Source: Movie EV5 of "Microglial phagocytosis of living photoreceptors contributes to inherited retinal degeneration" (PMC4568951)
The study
The authors use rd10 mice, which carry a mutation in the rod photoreceptor gene Pde6b and model the inherited blinding disease retinitis pigmentosa, to ask how microglia, the resident immune cells of the retina, interact with photoreceptors during degeneration.

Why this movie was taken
It is one of a set of live recordings of microglia in the outer nuclear layer, the layer of photoreceptor cell bodies. Retinas from rd10, CX3CR1+/GFP mice aged P21–24 were explanted, flat-mounted photoreceptor side up and kept at 32°C in oxygenated Ringer's solution without any drug treatment mentioned. Microglia express GFP (green). Hoechst 33342 labels all photoreceptor nuclei (blue); propidium iodide, excluded by viable cells, labels late apoptotic ones (red; the blue and red assignments are inferred from the stains). Single panel; confocal z-stacks shown as maximum projections, one per minute; the printed clock runs from 0 to 19 min. Scale is not given.

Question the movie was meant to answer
How does a microglial cell behave over time among the surrounding photoreceptor cell bodies, and over what area?

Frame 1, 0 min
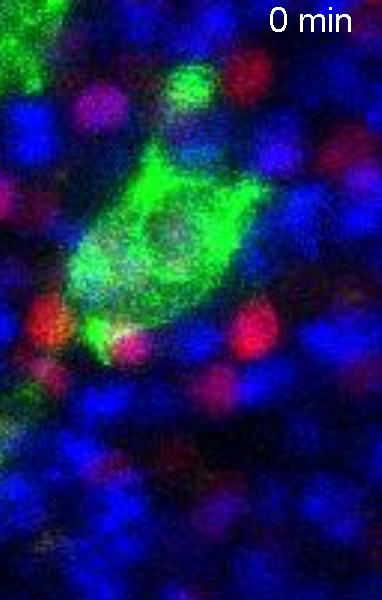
The outer nuclear layer of this rd10 retina is losing its rods while microglia work among their cell bodies. Rods use PDE6 to break down cGMP in light; in rd10, defective PDE6β is thought to let cGMP and calcium rise, and rods die in a wave that in other work peaks at about P23 (PMC8586524). In healthy retina, microglia keep mostly to the synaptic layers, surveying with fine branches. During degeneration they enter the photoreceptor layer, become amoeboid and phagocytose rods, including, in other work, some still living (PMC4958518). This recording tests how one such cell moves, what it contacts and how far it reaches.

Here the GFP-expressing microglia already looks activated: its swollen body spans several photoreceptor nuclei and carries short, blunt projections rather than fine branches. Its narrow end continues, without a break, into a dimmer GFP-positive strand that runs past dying rods and out of the field, probably a long process of the same cell. A rounded, GFP-poor region inside could be its own nucleus or a phagosome, and Hoechst signal within its flank suggests engulfed nuclei, though overlap in a projection cannot prove it. One projection abuts a propidium iodide-positive nucleus, a possible target. A GFP-positive sphere beyond the opposite end may be a process tip, perhaps a phagocytic cup, linked out of view. Scattered propidium iodide-positive nuclei among many that exclude the dye show that rod death is under way, and a second microglia lies nearby.

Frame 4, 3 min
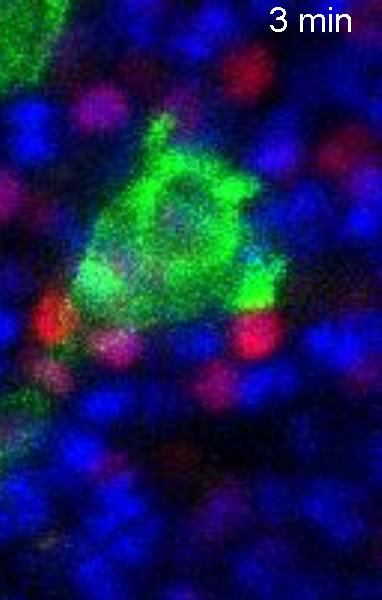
The microglia is swapping contacts: it withdraws two processes and pushes out a new one while its body stays among the same nuclei. The sphere beyond one end shrinks to a small tip on a thin stalk by 2 min, then to a short stub, supporting the earlier reading that it was a process tip linked to this cell. The projection against the propidium iodide-positive nucleus is largely gone by 1 min, and that nucleus stays put, so this contact was a probe, not an uptake.

On the opposite flank, a faint GFP signal reaches another propidium iodide-positive nucleus at 1 min and grows into a broad foot pressed flat against it by 3 min, with no cup around it yet. Such speed probably reflects local actin assembly and disassembly, perhaps steered by exposed phosphatidylserine or released nucleotides.

The GFP-poor region looks wider and more sharply rimmed. Because free GFP usually enters nuclei, a phagosome is plausible, but a shifting nucleus remains possible.

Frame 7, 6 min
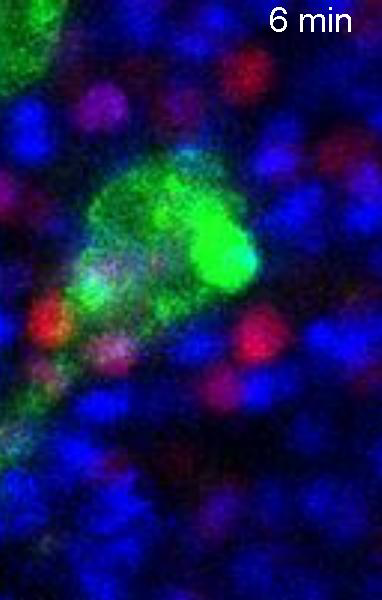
The microglia lets go of its second propidium iodide-positive rod without engulfing it, and pulls that arm back into its body. The broad foot stays pressed on the dying nucleus through 4 min, becomes joined to the body by a thick GFP-rich band at 5 min, and by 6 min has rounded into a dense lobe with a clear gap from the nucleus, which stays behind. Actomyosin contraction probably drives this retraction. A nucleus that excludes propidium iodide lies beside the foot and is overlapped by the lobe at 5–6 min, but it was there before the foot arrived and holds its place as the lobe moves, so the cell is passing over or under it rather than drawing it in.

The ring around the GFP-poor region smooths at 4 min and is lost by 5 min, favouring a remodelling vacuole or cup over a stable nucleus, though its rim may be hidden by cytoplasm flowing over it. The process on the opposite side is also withdrawn. At the cell's base, the dim strand between dying nuclei stays joined to the narrow end and thickens slightly, so it is probably this cell's own standing process.

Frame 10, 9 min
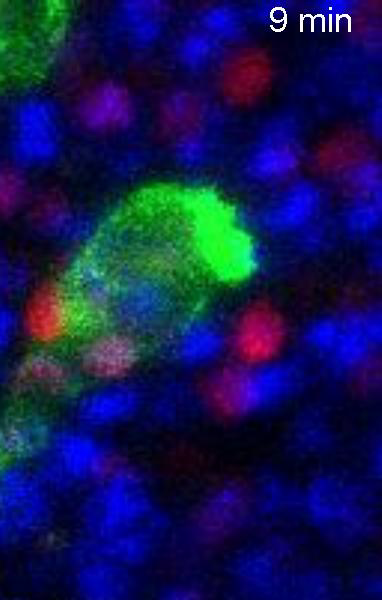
The microglia is drawing itself in: apart from the strand at its narrow end it has no arm extended, and it rounds off the shoulder away from the dense lobe and pulls back its upper edge, becoming a compact, smooth-sided teardrop by 9 min. Its base stays put, so this is reshaping rather than migration, probably through cortical actomyosin tension. The lobe flattens into a GFP-rich cap along one flank, perhaps cytoplasm free of organelles and cargo, ready for another protrusion.

From 8 min a rounded Hoechst-positive nucleus, without obvious propidium iodide, stands out in a GFP-poor spot within the dimmer body. By 9 min it has moved more than half a nuclear width toward the base while the rods around it stay still. It therefore seems to move inside the cell, as the microglia's own nucleus or as an engulfed rod, and a rod above or below is less likely. The nucleus at the edge of the lobe, by contrast, still holds its place.

At the narrow end, GFP overlap with one side of a propidium iodide-positive nucleus rises and peaks at 8 min. The microglia may be wrapping this dying rod, but no closed cup or inward movement is visible.

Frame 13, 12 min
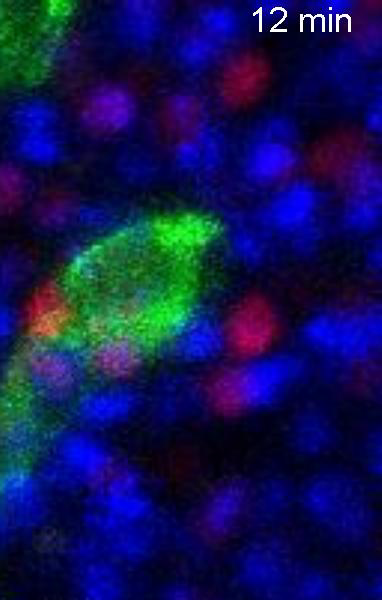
The microglia is sending a nucleus toward the gap at its narrow end while it dismantles its GFP-rich cap. The Hoechst-positive nucleus seen inside the body advances about one nuclear width per minute, from mid-body at 9 min, past a propidium iodide-positive rod at the base, to the gap between two dying rods by 12 min, where it overlies a weakly positive one. Those rods stay put, so this nucleus travels inside the cell: probably the microglia's own nucleus leading a move, or a phagocytosed rod. Microglia in other rd10 explants carry engulfed nuclei through their cytoplasm toward the soma (PMC4958518).

The cap holds through 10 min, narrows at 11 min as a bright band spreads down the adjoining flank, and by 12 min leaves a small corner patch plus a new bright zone at the base. That order suggests cytoplasm flowed along the flank, probably driven by actomyosin contraction, although movement in depth could contribute. The cap therefore fed another side of the cell rather than a protrusion from the same spot, as I had suggested.

The upper and outer edges retreat, so the cell covers less area, while the strand beyond the gap broadens. At the narrow end, GFP overlap with the dying rod fluctuates while that nucleus holds position, weakening the wrapping idea.

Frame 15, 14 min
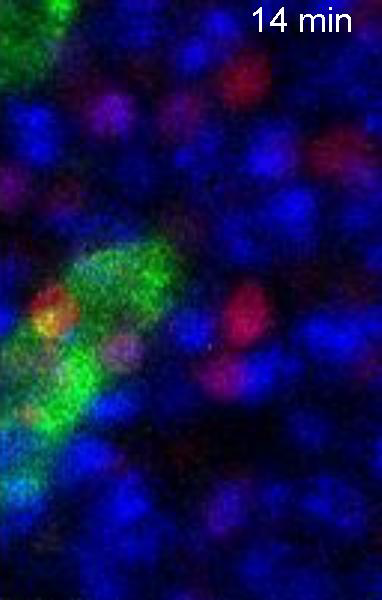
The microglia is shifting its mass out through its base, so what I called reshaping without migration is now becoming translocation, and the internal nucleus goes first. By 13 min that Hoechst-positive nucleus lies in the strand beyond the gap, ahead of the GFP-rich cytoplasm. The old cap is gone by then, and the body is a dim, rounded sac with a dense GFP-rich bulge at the base. By 14 min the bulge has lengthened through the gap and filled the strand, while the far edge of the body pulls in and the sac shrinks. Rear contraction probably drives cytoplasm forward through the narrow spaces between rod cell bodies, and the strand served as the leading process.

A compact propidium iodide-positive speck, about half a nucleus wide, stands out in the front by 14 min. It could be an engulfed fragment carried with the flow or debris beneath the cell.

GFP covers a weakly propidium iodide-positive nucleus at the base at 13 min, then uncovers it by 14 min with the nucleus left behind: contact in passing, not uptake. A similar neighbour remains overlapped by GFP and could be engulfed or simply overlain. The strongly positive rod nearby also stays put, now more overlapped than before.

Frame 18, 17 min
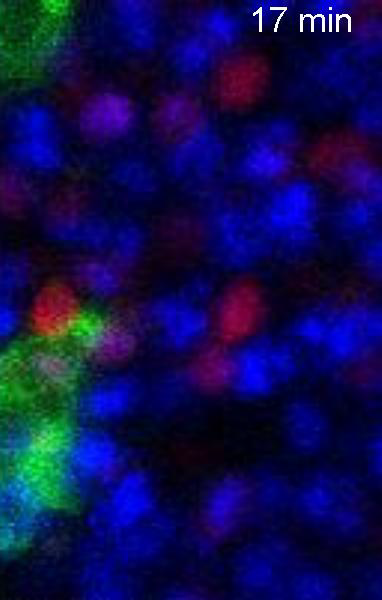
The microglia completes its translocation, hauling its rear through the gap between two dying rods and settling its body beyond them. The rear moves fastest: the sac collapses by 15 min, retreating roughly two nuclear widths and leaving a GFP-rich stump that shrinks to a small knob between the two propidium iodide-positive nuclei by 17 min. Meanwhile the GFP-rich front spreads past several nuclei that exclude the dye. This order fits contractile rear retraction, with the knob probably a trailing tail held by the narrow gap or by adhesion.

The propidium iodide-positive speck advances about one nuclear width with the front between 14 and 16 min, while the weakly positive nucleus behind it holds position. The speck is therefore probably cargo inside the cell, a fragment of a rod engulfed earlier, whereas the nucleus is probably only overlapped. The strongly positive rod loses its GFP overlap by 16 min and stays behind, so the wrapping idea fails. Retraction also uncovers a nucleus where the sac lay, so some of the Hoechst signal I considered engulfed in the flank was probably a rod at another depth.

Dye-excluding and dying rods beside the abandoned site drift toward it, as if the departing cell had held them apart.

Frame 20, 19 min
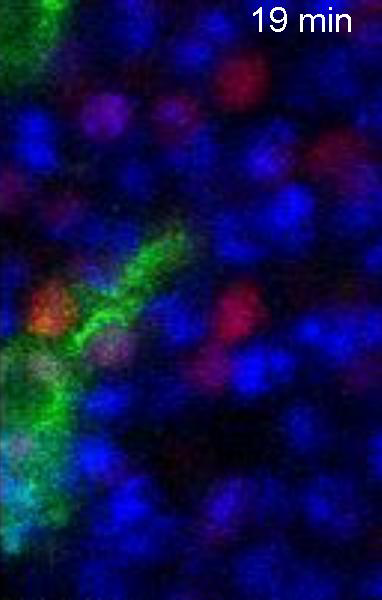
The microglia reverses its reach, sending a thick process back through the gap it had just vacated. The knob I called a trailing tail becomes the root of this process, so the translocation was not committed. The process extends more than one nuclear width by 18 min and two to three by 19 min, while the body stays beyond the gap. Such speed probably combines actin assembly at the tip with cytoplasm pushed through the neck; the GFP-rich front dims as GFP brightens toward the neck, consistent with that flow.

The process arches along the edge of one propidium iodide-positive nucleus, and its tip now overlies a faint one. GFP again partly overlaps the strongly positive rod, so contact there is renewed. None shows a closed cup or moves inward. The small propidium iodide-positive speck within the body has been there since 14 min; after pausing it shifts sideways by about half a nuclear width at 19 min while the rods nearby stay put, which again suggests carried cargo.

Over 19 min, this cell repeatedly revisits the same few rods without completing an uptake, although it seems to carry material from an earlier meal.

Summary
In this degenerating rd10 retina, a GFP-expressing microglia searches among dying and dye-excluding rods by remaking its whole shape, rather than by moving fine branches from a fixed body. At 0–3 min it trades processes, and a broad foot flattens against a propidium iodide-positive rod. By 6 min it has pulled that foot into a dense lobe, leaving the rod behind. It compacts at 7–9 min. From 8 to 13 min a Hoechst-positive nucleus crosses the cell at about one nuclear width per minute, through the gap between two dying rods and into a strand that was joined to the cell from the start. GFP-rich cytoplasm follows at 12–14 min, and by 17 min the rear has passed the gap. At 18–19 min the cell sends a thick process back through it.

Actin assembly at the tips and actomyosin contraction behind could drive this cycle, though neither is labelled. The travelling nucleus is probably the microglia's own, leading the move, but an engulfed rod is possible. A small propidium iodide-positive speck moves with the front from 14 min, probably cargo engulfed earlier. Contact could let the cell sample signals on rods before phagocytosis, but no complete uptake is seen. Hoechst or propidium iodide signals that stay put as the cell moves are depth overlap.

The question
Partly answered. The microglia behaves as a mobile, repeatedly probing cell, not a stationary phagocyte. It extends and drops contacts within minutes (0–6 min), translocates (12–17 min) and returns to ground it has just left (19 min).

Between 0 and 16 min the centre of its visible body moves about five nuclear widths. At 0 min it already spans about ten, and over the recording its reach covers about twelve, if the sphere at 0 min belongs to it. With rod nuclei of about 5 µm, known from other work (PMC4487332), that is about 25 µm of travel and 60 µm of reach. This is only approximate: there is no scale, depth is projected, and the cell runs off the field. One cell cannot show the typical range.

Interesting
1. Nearby rods shift as the microglia leaves. On one flank, propidium iodide-positive and dye-excluding nuclei move about 0.4–0.75 of a nuclear width toward the vacated space, beginning at 12 min, while distant nuclei move at most about 0.2. A nucleus beside the arriving front moves away from it by about a third of a width. The microglia may push rods apart as it enters and let them relax as it leaves. Fairly sure of the movement, less of the cause; track nuclei in 3D with and without microglia.

2. A nucleus passes the gap before most of the cytoplasm. Its dye exclusion and near-rod size do not tell the microglia's own nucleus from a living rod inside a phagosome. Sure that it moves with the cell, unsure what it is; label microglial nuclei with a histone reporter and rods with a different one.

3. Membrane-permeable rods are touched repeatedly but not seen to be engulfed. In another movie of this set, a microglia wraps a dye-excluding nucleus and draws it into its body within about ten minutes, so 19 min can be long enough. Permeability may not suffice to trigger uptake, or this cell may be full. Sure of the contacts, unsure of the cause; image annexin V or MFG-E8 with a pH-sensitive cargo dye, and block the vitronectin receptor.

4. The microglia reuses the gap between two dying rods. It might be an easy path, or a site of adhesion or attractant. Low confidence, from one return; record longer, label matrix and extracellular space, and block P2Y12 or integrins.

